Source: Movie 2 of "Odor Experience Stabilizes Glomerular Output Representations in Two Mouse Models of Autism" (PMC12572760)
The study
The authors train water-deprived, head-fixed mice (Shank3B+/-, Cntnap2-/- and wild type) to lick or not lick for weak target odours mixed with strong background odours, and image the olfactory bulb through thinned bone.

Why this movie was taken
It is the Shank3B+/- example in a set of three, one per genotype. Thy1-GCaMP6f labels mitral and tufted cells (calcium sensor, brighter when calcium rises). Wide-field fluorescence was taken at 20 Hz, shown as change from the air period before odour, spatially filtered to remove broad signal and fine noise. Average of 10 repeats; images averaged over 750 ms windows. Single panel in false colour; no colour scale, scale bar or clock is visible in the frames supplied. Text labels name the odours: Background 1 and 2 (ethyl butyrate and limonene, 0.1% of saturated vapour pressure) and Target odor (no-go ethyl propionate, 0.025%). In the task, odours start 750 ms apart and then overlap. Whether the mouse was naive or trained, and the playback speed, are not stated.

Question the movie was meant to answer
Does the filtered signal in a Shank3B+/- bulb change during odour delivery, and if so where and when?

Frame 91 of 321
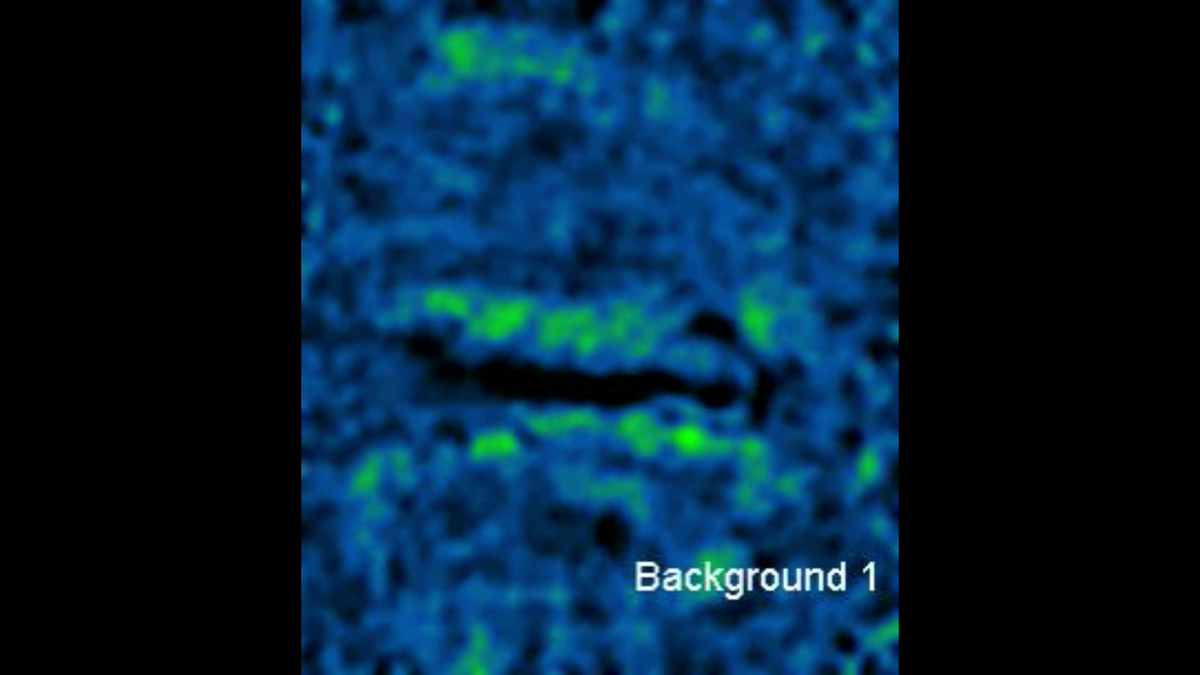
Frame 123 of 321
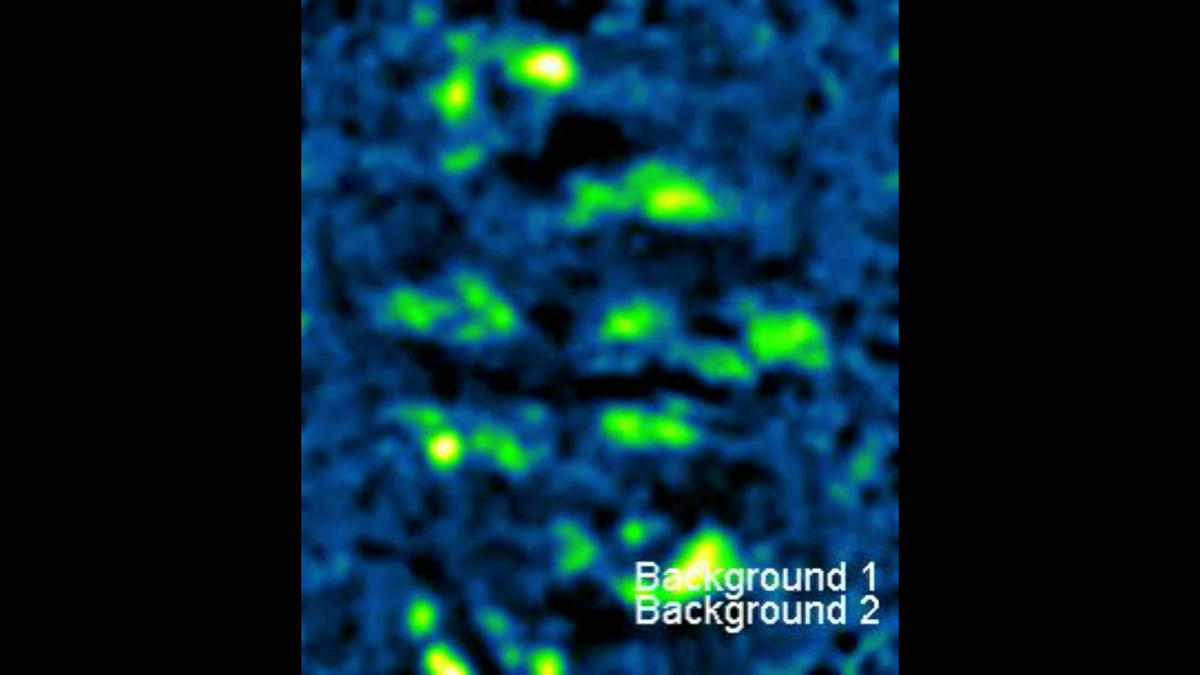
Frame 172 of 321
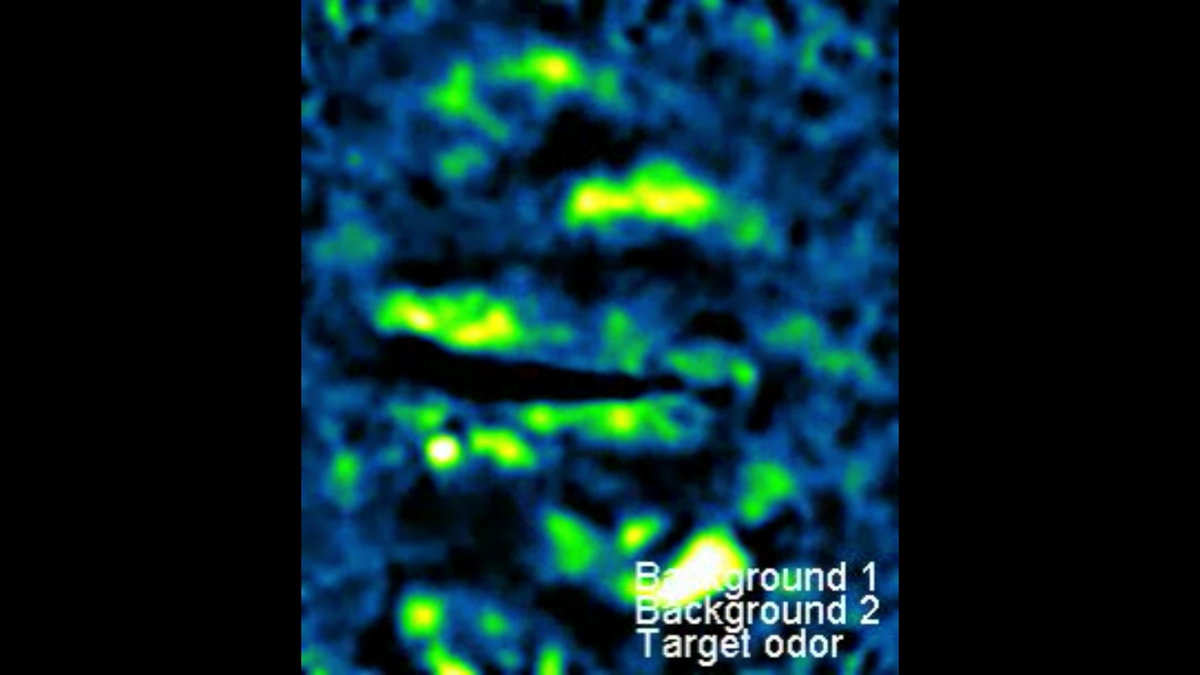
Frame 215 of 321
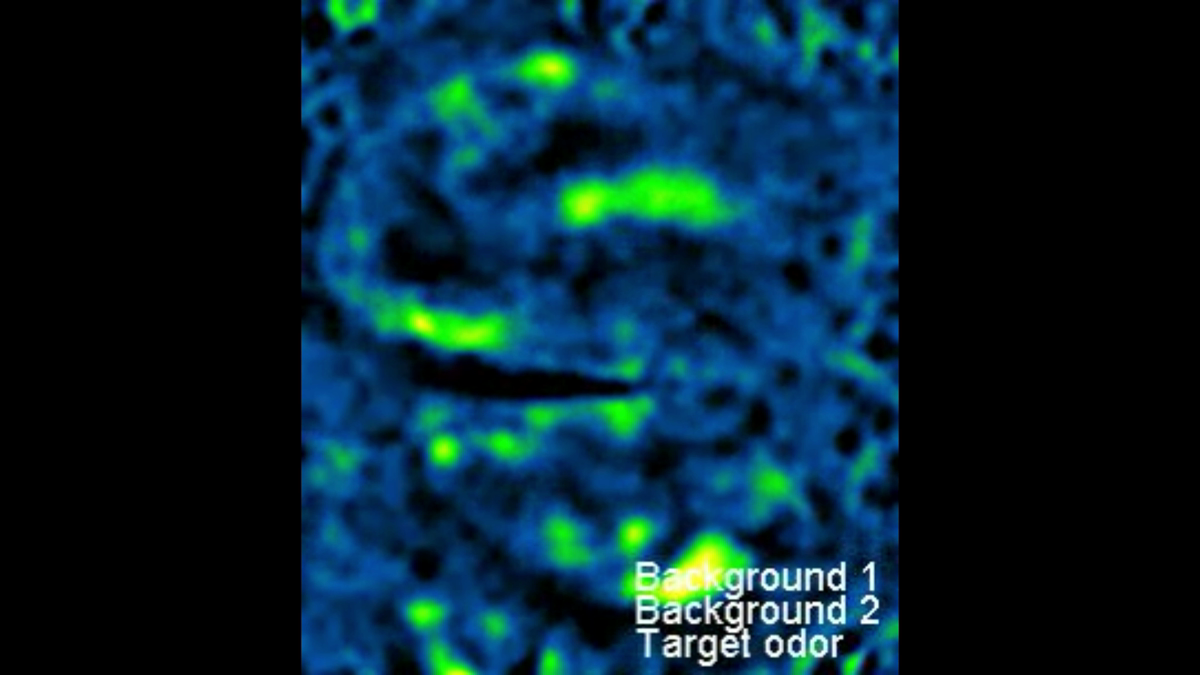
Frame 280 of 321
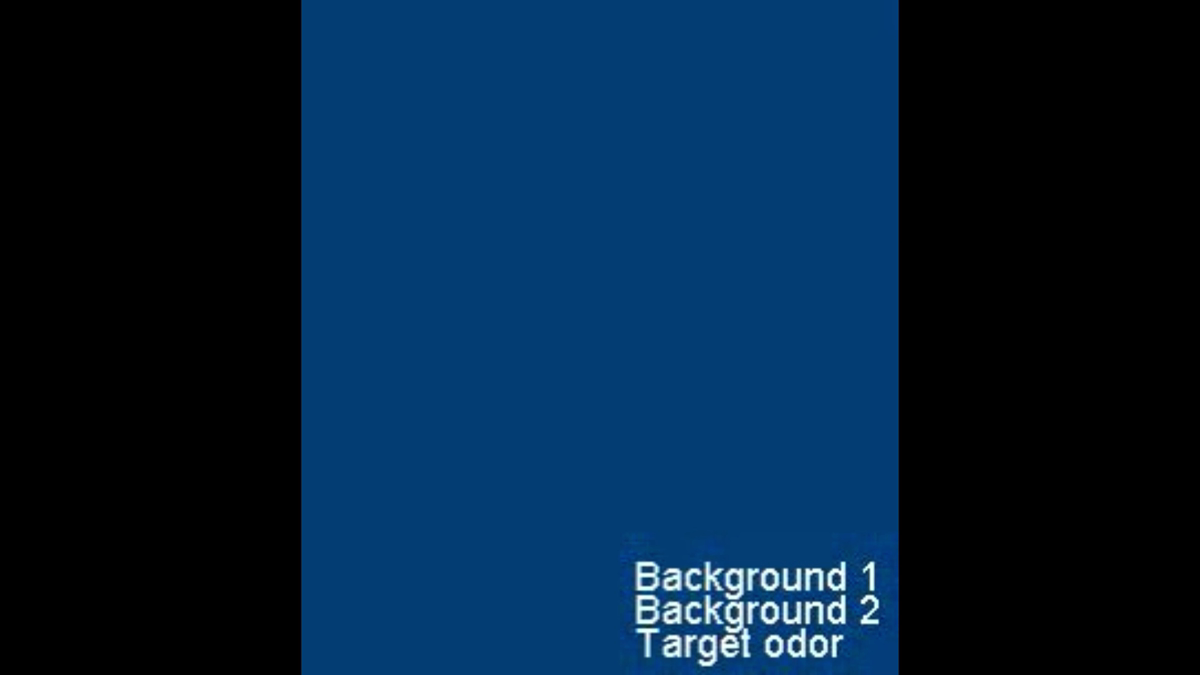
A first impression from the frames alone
Neighbouring glomerulus-sized foci exchange dominance during the odour, similarly in both bulbs. Seen: at 120-128 the right-hand part of the upper-bulb group is brightest and its left member is weak. The left member grows through 136-144, matches it at 168-176, and is the brighter point in 184 and 215-248. In the lower bulb, the smaller foci beside the large saturated focus also start weak at 120. They outlast the burst, while the large focus loses its peak by 184-240. Inference: adjacent glomeruli have different onset and decay, so the group is more than one glomerulus changing gain. The slow members could be driven by Background 2 (limonene), by slower receptor input, or by release from inhibition; the fast ones may adapt. Similar behaviour in both bulbs argues against a local artefact. The notes contrast the whole paired groups with the distant focus, but do not report this exchange within a group.

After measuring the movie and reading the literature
Neighbouring smell spots change rank during odour
In one mouse smelling overlapping odours, the brighter of two spots about a third of a millimetre apart in the brain's smell centre was overtaken by its weaker neighbour within about a second, and one of two comparisons in the opposite bulb did the same more weakly.

Bulb output is usually shown as a map, but in this movie the map changes rank while the odours are on. An elongated group in the upper bulb holds two stable peaks. The right one answers more strongly first; the left begins at about two-thirds of its size, overtakes by frames 149-160, and leads in 45 of 46 images from 181 on. This exceeds what pre-odour noise gives if both share one time course, survives changes of region, and is visible in the raw green channel. Shift and filter leakage do not explain it.

The claim must be narrower than the first reader's. Two of three pairs exchange rank: the upper pair clearly, one lower pair marginally (p=0.06). The second lower pair only approaches equality, and the large lower focus is clipped and partly under the label. The swap comes before the burst and is partly undone by it, so the right member looks phasic and the left sustained. The upper spots are about 370 um apart by the noise-derived scale, so not adjacent glomeruli. Across the field, 5 of 17 foci grow and 11 shrink: diversity, not a single gain change.

The cause is untested: there are no single odours, single trials or sniff traces. A step added to a scaled fast trace falls near 138-145 for the two exchanging pairs, about half a second after the limonene label, like the delay after the first odour in the other mice. That makes limonene arrival the leading explanation, at 0.45. Several results weaken it. Timing is loose on retest, the third pair fits best before the limonene label, and an equally free gain-change model is only modestly worse for the upper pair. In the other movies 6 of 7 pairs step at 166-170, not at limonene. Adaptation and sniff coupling remain live. Similarity between bulbs argues against a local artefact, but both share the same sniffs.

Diverging neighbours appear in both other movies (7 of 7 chosen pairs), but only 1 of 7 crosses, in the wild type. Nothing ties this to Shank3B.

Fig 1E prints the upper group before and near the swap, and Fig 2 plots ROIs that start at different times, without comment on neighbours in the passages read. Glomerulus-specific adapting, sustained and facilitating responses that change relative patterns during an odour are established. This is a real but expected example, new only in its staggered mixture and its one clear swap.

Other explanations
1. Different adaptation or gain loss (0.3). For: UR falls 119 to 94 and Lbig 98 to 57; 11 of 17 foci shrink; in 1 of 7 pairs of the other movies this model fits better than a step (WT lower 3/5, 3529 vs 4592). Against: UL rises 79 to 103 and Lm 63 to 85; 5 of 17 foci grow; worse fit in 3 of 3 pairs here.

2. Sniff coupling, phasic vs tonic (0.15 as main cause, likely contributor). For: dominance swings with bursts near 125, 170 and 200. Against: a lasting offset remains between bursts. No sniff trace in the movie.

3. Release from inhibition or slow receptor input (0.06; untestable here).

4. Artefact, all forms together, upper pair (0.04):
- Lateral shift: no shift reproduces the change.
- Filter leak: simulated surround at 80 px is 2-11% of peak.
- Saturation: does not clip; crossing is in the raw green channel.
- Splicing: only 2-3 fold frame holding.

For the lower cluster, noise is not excluded (p=0.06 and 0.045), the large core clips under the label, and the sampled tip clips at 7% of pixels in the burst.

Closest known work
Nearest: PMC8059884 (passages read): glutamate input to mitral/tufted cells, anaesthetised and awake, is sustained, adapting or slowly facilitating in different glomeruli for one odour, including ethyl butyrate, so relative glomerular patterns change during the odour. Same phenomenon. Left as new: wide-field calcium, a staggered three-odour mixture, and a rank swap in one pair with a marginal counterpart in the opposite bulb.

PMC8474650 (passages read): mitral/tufted calcium shows glomerulus-specific adaptation and diverse time courses. Differs: repeated single odours.

PMC5719977 (passages read): mitral cells adapt to backgrounds; mixture responses depend on history. Differs: cell bodies, 40 s background.

PMC3243692 (passages read): mixture maps are near-simple combinations of component maps. Differs: simultaneous binary mixtures, anaesthetised.

PMC9925783 (passages read): same task; ROIs under 50 um apart differ in tuning; limonene activates 37% of glomeruli. Differs: this dynamic is not in the passages read.

PMC3610170 (abstract only): sniffing predicts irregular awake dynamics.

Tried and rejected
- Limonene timing as a rule across movies: came out against (steps at 166-170 in 6 of 7 pairs).
- Step vs gain change with equal freedom: step fits better in 3 of 3 pairs here, modestly for the upper pair.
- Image shift, filter surround, colour-table error: rejected for the upper pair.
- Middle of the upper group as a third slow member: not significant (p=0.26).
- Bilateral timing as proof of shared local cause: detrended correlation of the differences 0.51 (baseline -0.29), but crossed pairs also correlate (UL with Lbig 0.54), so shared sniffing could explain it.
- Two-component decomposition: second component (1638) no larger than scaled pre-odour noise (1820); illustrative only.
- First script failed on a library.

